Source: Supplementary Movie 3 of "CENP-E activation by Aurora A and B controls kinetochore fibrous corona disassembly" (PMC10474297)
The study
The authors use mutants, RNAi, kinase and motor inhibitors and live imaging in human cells to ask how phosphorylation of CENP-E, a microtubule plus-end-directed motor found in the outermost layer of kinetochores (the fibrous corona), affects that layer during mitosis.

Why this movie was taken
To look at the mutant protein at high time resolution. The cell is a human U2OS cell in early mitosis expressing GFP-tagged CENP-E T422A, in which threonine 422, a site phosphorylated by Aurora A and B kinases, is replaced by alanine. For experiments the cells' own CENP-E was depleted by siRNA. Left panel: GFP-CENP-E T422A, inverted grey (dark = more signal). Middle: H2B-RFP, marking DNA, inverted grey. Right: merge, GFP green and DNA magenta. Spinning-disk confocal, maximum projections of z-stacks. Printed clock is min:sec, 00:00 to 01:30; 10 frames, so about 10 s apart. Any arrowheads were added by the authors. No scale bar is visible in the frames seen.

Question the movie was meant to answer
Where is the mutant CENP-E in early mitosis, and does its distribution change over this time, and if so how?

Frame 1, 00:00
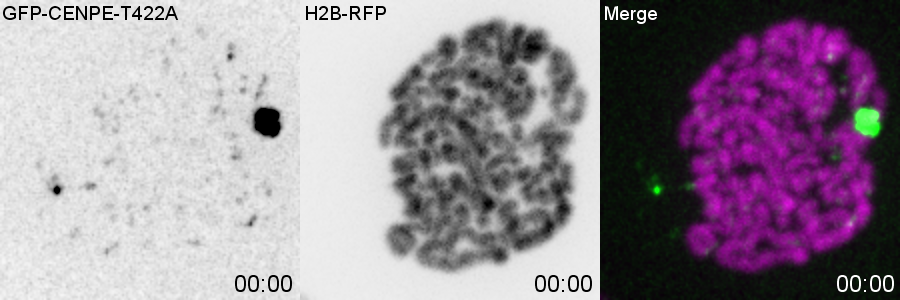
This human cell is entering mitosis, when each chromosome's kinetochores must capture spindle microtubules. Before stable attachment, unattached kinetochores build a fibrous corona, an outer layer containing CENP-E and, through Spindly and RZZ, the minus-end-directed motor dynein. From other work, dynein carries chromosomes toward the poles and also strips corona proteins, CENP-E among them, off kinetochores along microtubules (PMC7199848), while CENP-E walks toward plus ends and moves chromosomes to the equator. Aurora A and B phosphorylate CENP-E at T422; with alanine there, that control is lost, and the movie asks where the mutant motor resides and whether it stays put.

The chromosomes are already condensed into distinct threads but still fill a rounded, nucleus-shaped territory with no metaphase plate, so the cell is probably around nuclear envelope breakdown or in very early prometaphase. GFP-CENP-E T422A forms faint puncta scattered over the chromosomes, probably kinetochores that have only begun to load motor. Far more is concentrated in a large, intense body lying in a bay of the chromatin, and a small focus with a fainter spot beside it lies outside the chromatin on the opposite side. These are probably the two spindle poles: in the study's tubulin-stained T422A cells at this stage, one large GFP mass sits at one microtubule aster and a much weaker signal at the other. The large body may therefore be aggregated or stored motor held at a centrosome, and because kinetochores are still so faint, much of it probably never came from them.

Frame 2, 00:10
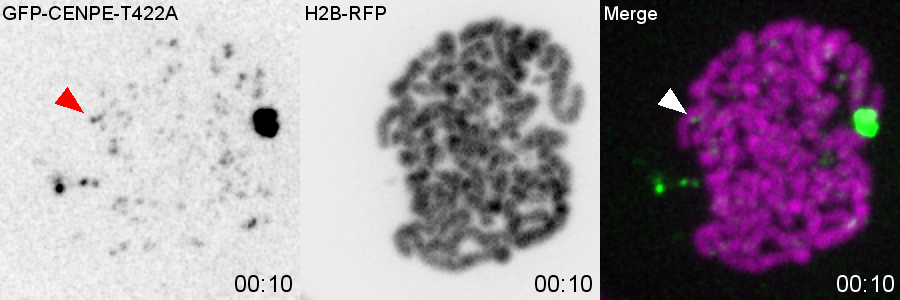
The kinetochores are starting to load CENP-E T422A. More puncta stand out over the chromosomes than ten seconds ago and the existing ones are brighter, as expected if cytoplasmic motor is binding as coronas assemble. The small focus also brightens and lengthens, its fainter upper spot strengthening, so motor is collecting at this probable pole as well.

Two distinct puncta have appeared in the gap between the focus and the chromatin edge, where one streak was visible before. A faint speck of H2B lies between them, so they are more likely the sister kinetochores of a small or partly out-of-view chromosome at the edge than motor shed without DNA. They now lie nearer the focus than the streak did, but a single step cannot show that they are being pulled.

The authors point to a small double CENP-E signal on a chromosome at the same side of the chromatin, probably a kinetochore pair worth following. The chromosomes shift slightly, with the edge facing the focus drawn in, and remain unaligned. The large body is too bright in this display to judge whether it gains or loses motor.

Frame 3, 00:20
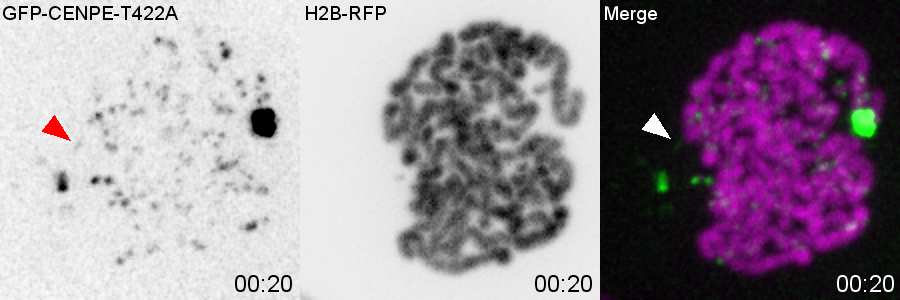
CENP-E T422A keeps loading onto kinetochores while a small amount may be leaving one. Puncta are again brighter and more numerous across the chromosomes, so the net change there is gain. The authors' arrowhead now points to a very faint, short streak just beyond the chromatin edge, displaced toward the small focus and with no H2B signal under it. If it came from the kinetochore marked ten seconds earlier, it has left without its chromosome, as expected if dynein strips corona material along a microtubule rather than hauling the whole chromosome poleward. The link is tentative: the double signal on the chromosome is still there and no dimmer, so any loss is partial, and an equally faint particle is visible off the chromatin on the other side of the focus.

The focus stays elongated, its upper part a little stronger, so motor was already gathering there before this packet could have arrived. The two puncta beside it now lie nearer the chromatin and still flank a faint H2B speck. They have moved together, away from the focus, as sister kinetochores of one chromosome would.

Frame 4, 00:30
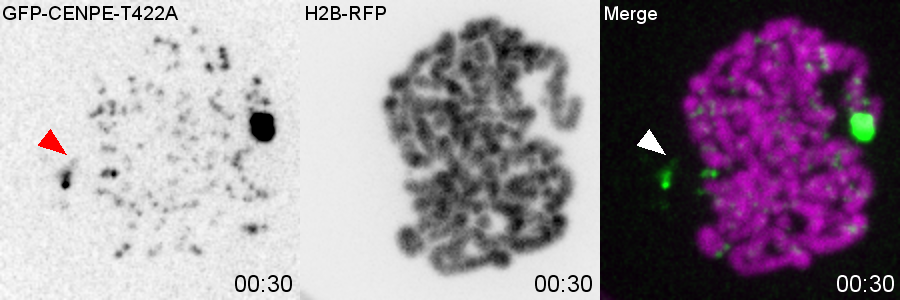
A faint packet of CENP-E T422A is probably travelling to the small focus, which is probably a spindle pole. The streak the authors marked just beyond the chromatin now lies beside the focus and almost joins it, having covered about half its remaining distance in ten seconds, still with no H2B signal beneath. If it is the same material, motor has moved poleward without its chromosome, the direction expected of dynein and opposite to CENP-E's own plus-end walking. Neither microtubules nor dynein are labelled, and the total signal in the focus has hardly changed, so the packet is approaching rather than delivered.

The two puncta near the focus have moved back onto the chromatin edge together, which supports their being sister kinetochores on a peripheral chromosome. Kinetochore puncta elsewhere continue to brighten and some appear paired, so kinetochores are gaining motor overall while a little may leave. The large body is too bright in this display to reveal small exchange.

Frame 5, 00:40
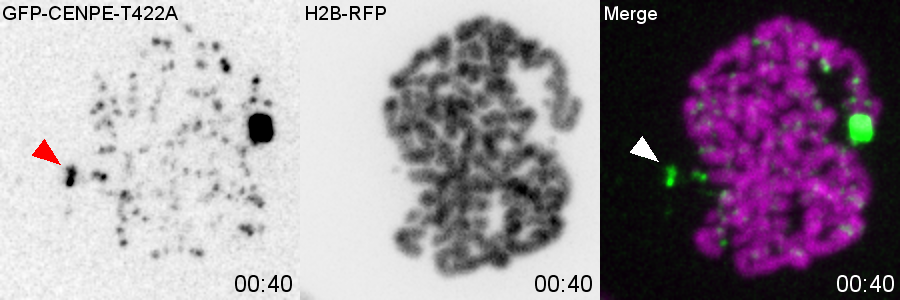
CENP-E T422A has probably finished a short poleward trip. The faint streak that nearly touched the small focus is no longer separate, the authors' arrowhead now marks the focus itself, and the focus has gained signal, mostly in its upper part. That fits a packet of motor merging with the pool at a pole, still without a chromosome. The double shape of the focus is not itself evidence of arrival, because a fainter upper spot has been there from the start and has been strengthening steadily. One weak packet is also unlikely to explain the whole increase.

The chromosomes facing the focus have drawn inward, deepening the notch at that edge, while gaps widen between threads elsewhere. Early spindle forces, or an aster pressing in, could cause this. The two edge puncta have shifted back toward the focus, and a faint H2B speck lies beside them off the main chromatin, so they are probably still sister kinetochores whose chromosome is being moved with them.

The brightest kinetochores have gained more motor again. Loss from any of them is small beside the loading.

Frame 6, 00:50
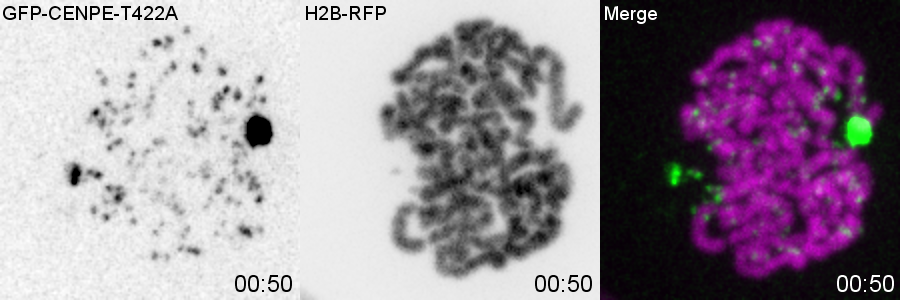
The two probable poles are approaching each other, and kinetochores beside the small focus are probably being drawn to it. The chromatin remains indented opposite the small focus and around the large body, where a hooked chromosome arm has stood clear since the start. The indentations fit asters pushing in or microtubules pulling on kinetochores.

CENP-E T422A at the small focus increases by about a quarter, and the focus is now a broader, uneven cluster rather than two spots, so motor is still arriving and being kept. The pair of edge puncta has moved close to it, accompanied by the faint H2B speck, which fits sister kinetochores being hauled poleward with their chromosome, as dynein at kinetochores is known to do. Other puncta gather at the neighbouring chromatin edge and some trail toward the focus; shed corona material may be mixed among them, but none can be followed on its own. Puncta elsewhere change little in number or brightness, so the rapid phase of kinetochore loading is easing.

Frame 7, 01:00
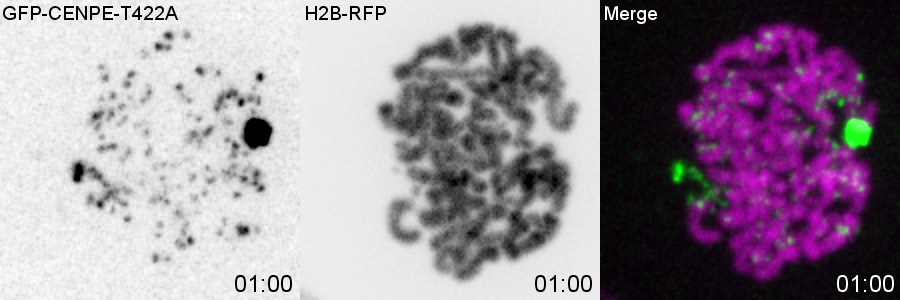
CENP-E T422A now links the chromosomes to the small focus. Puncta that were loosely gathered at the chromatin edge have become a nearly continuous, branched trail of beads and short streaks running to it. Two processes could make this file along microtubules. Kinetochores may be drawn poleward with their chromosomes: the faint H2B speck that has accompanied the edge pair lies within the pole end of the trail, and the inner end overlies thin chromatin. Motor may also be stripped from several kinetochores and carried along the same microtubules, probably by dynein: the middle of the trail has little H2B. Single particles cannot be tracked at 10-second spacing, so direction is inferred and the two cannot be separated here.

The focus stays bright and elongated, so the motor there is retained. The chromosomes keep rearranging without alignment, with wider gaps between threads and one looped arm standing clear below the trail. Kinetochore puncta remain as numerous as before and slightly brighter, so no net loss has begun. Puncta also run together in an arc near the large body, without clearly joining it.

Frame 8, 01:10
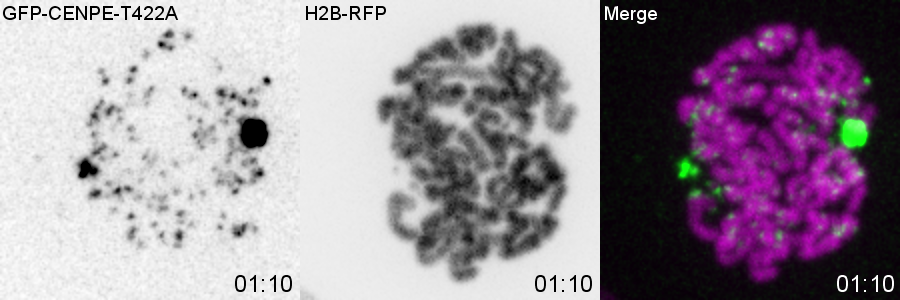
CENP-E T422A that was strung out beside the small focus has probably been gathered into it. The branched trail has broken up into a few separate puncta, while the focus has become a broader, lobed cluster lying closer to the chromatin and about a fifth brighter. The focus makes its largest step inward here, so it has met some of the trail as well as received it, and the faint H2B speck now lies at the cluster's chromatin-facing edge. The cluster is therefore probably polar motor plus one or more kinetochores brought against the pole. Motor stripped and delivered by dynein may have joined it, but the signals are no longer separable.

The chromosomes have rearranged quickly: threads in the middle are more clearly separated, with new gaps between them, as expected if microtubules are now pulling or pushing among them. They still form no plate. Puncta are sparser and fainter in the middle than around the periphery, including near the large body and at the chromatin edge below. The central ones are not dimming, so the contrast does not reflect motor loss there; kinetochores nearer the forming spindle's outside simply carry more, or are moving outward.

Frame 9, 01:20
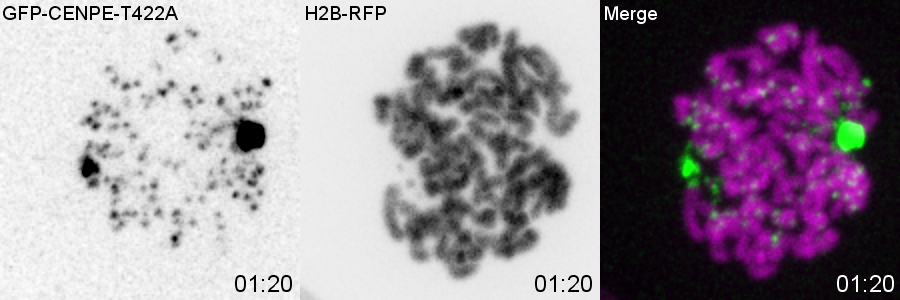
The large CENP-E T422A body now behaves like the second pole. Its outline has become angular, and faint short streaks radiate from it to puncta on the neighbouring chromatin, as expected if motor or kinetochores are moving along microtubules of an aster there. More puncta crowd around it than before, so kinetochores are probably gathering near both poles. Direction cannot be read from one interval, and motor delivered from kinetochores cannot be told from the store already present.

The small focus is more compact in shape, with a tail of puncta, yet it has gained more signal, so motor is packed together and retained there. The chromatin notch beside it has widened, and a cleft has opened between central chromosomes, as expected if spindle microtubules are pushing in or pulling kinetochores. CENP-E puncta form a rough ring around a sparse centre, consistent with kinetochores collecting around a forming spindle, as they do in the tubulin-stained T422A cells. Many remain on chromosomes, still unaligned, and they are as numerous as before, so stripping has not emptied them. Faint H2B specks persist in the notch, so some signal there is probably on chromatin.

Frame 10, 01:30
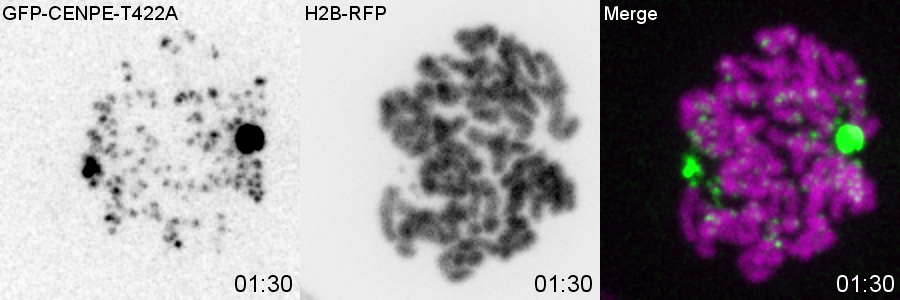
The chromosomes are still being separated by early spindle forces. A channel leading in from the large body now runs between central chromosomes, with a second branch beside it, as expected if microtubules growing from a pole there are pushing between the arms or pulling on kinetochores. No plate has formed.

CENP-E T422A stays concentrated in both bodies, and the small focus remains compact with puncta trailing along the neighbouring notch. The large body is round again and its connecting streaks are less distinct, so those links were brief, although puncta still crowd around it. Faint puncta across the middle also blur the ring, so outward movement of kinetochores is uncertain.

Over 90 seconds, the net change on kinetochores is gain: they load the mutant motor, mostly in the first 40 seconds, and are not emptied. The small focus meanwhile more than triples in signal, and one faint packet reaches it without DNA. The packet fits early corona stripping, but kinetochores arriving at the pole and cytoplasmic motor probably add to that growth. In a tubulin-stained T422A cell of this study, both such bodies lie at spindle poles and kinetochores empty only over about 15 to 20 minutes, while a wild-type cell keeps kinetochore CENP-E. In a Spindly-depleted T422A cell the kinetochores stay bright and no large polar bodies form, which supports dynein-driven removal although this movie does not test it.

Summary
At mitotic entry, kinetochores load a corona that captures microtubules. CENP-E walks toward plus ends, while dynein can carry corona proteins toward poles. At 00:00 the chromosomes are condensed but still fill a nucleus-shaped territory, kinetochores carry only faint CENP-E T422A, and two unequal bodies already hold much of the motor. Net loading is the main change on chromosomes: puncta brighten and nearly double in detectable number by about 00:30 to 00:40, then hold with a slower rise to 01:30. Meanwhile, a faint packet without H2B appears beyond the chromatin (00:20), lies beside the small focus (00:30) and is no longer separate (00:40). A pair of puncta flanking a faint H2B speck (from 00:10) is drawn up to the same focus by 00:50, and a trail links chromatin to it at 01:00. So whole kinetochores probably reach this pole as well as stripped motor. The small focus grows steadily, more than threefold by 01:30. The chromatin is notched beside the large body from the start and increasingly beside the small focus, and channels open between chromosomes (01:10 to 01:30), suggesting early spindle forces. No plate forms.

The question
The movie answers it largely. CENP-E T422A is on many kinetochores and at two probable spindle poles, one holding far more than the other. In the study's tubulin-stained T422A cells, the matching bodies sit at the spindle poles. Its distribution does change: kinetochore puncta strengthen (00:00 versus 00:40), and the small focus grows from a dot to a cluster (00:00 versus 01:30). The marked packet (00:20 to 00:40) supports movement from a kinetochore to a pole, but it is barely above background when first seen, its source kinetochore does not dim, and direction is inferred from 10-second steps. The trail (01:00) is weaker evidence, because it contains faint chromatin. Kinetochores are not emptied within 90 seconds. In companion cells they empty over about 15 to 20 minutes with T422A, stay occupied with wild-type CENP-E, and stay bright with T422A when Spindly is depleted. That supports Spindly- and dynein-dependent removal, from one cell per condition here.

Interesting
First, kinetochore signal rises while the small focus grows, and the focus grows before the packet arrives. Loading and stripping may run together, with cytoplasmic motor supplying both places; the diffuse signal outside the chromosomes fades meanwhile, although bleaching could add to that. Confidence is high for the rise, low for turnover. Photoactivating kinetochore CENP-E, with and without dynein inhibition, would test it.

Second, the two bodies are very unequal, and the large one is already intense when kinetochores are faint. Companion T422A cells show the same inequality at their two centrosomes before kinetochores load. So the large body is probably a pole carrying a store or aggregate of motor that largely never came from kinetochores. It is too bright in this display to show exchange. Photobleaching would separate an exchanging pool from an immobile aggregate, and pericentrin labelling would confirm the pole.

Third, the bodies end about a quarter closer together in projection, approaching throughout and fastest around 01:10. Asters may be moving inward once the nuclear envelope opens, or the axis may be tilting. Confidence is high for the approach in projection, low for the cause. Three-dimensional imaging of centrosomes, microtubules and nuclear envelope would distinguish these.

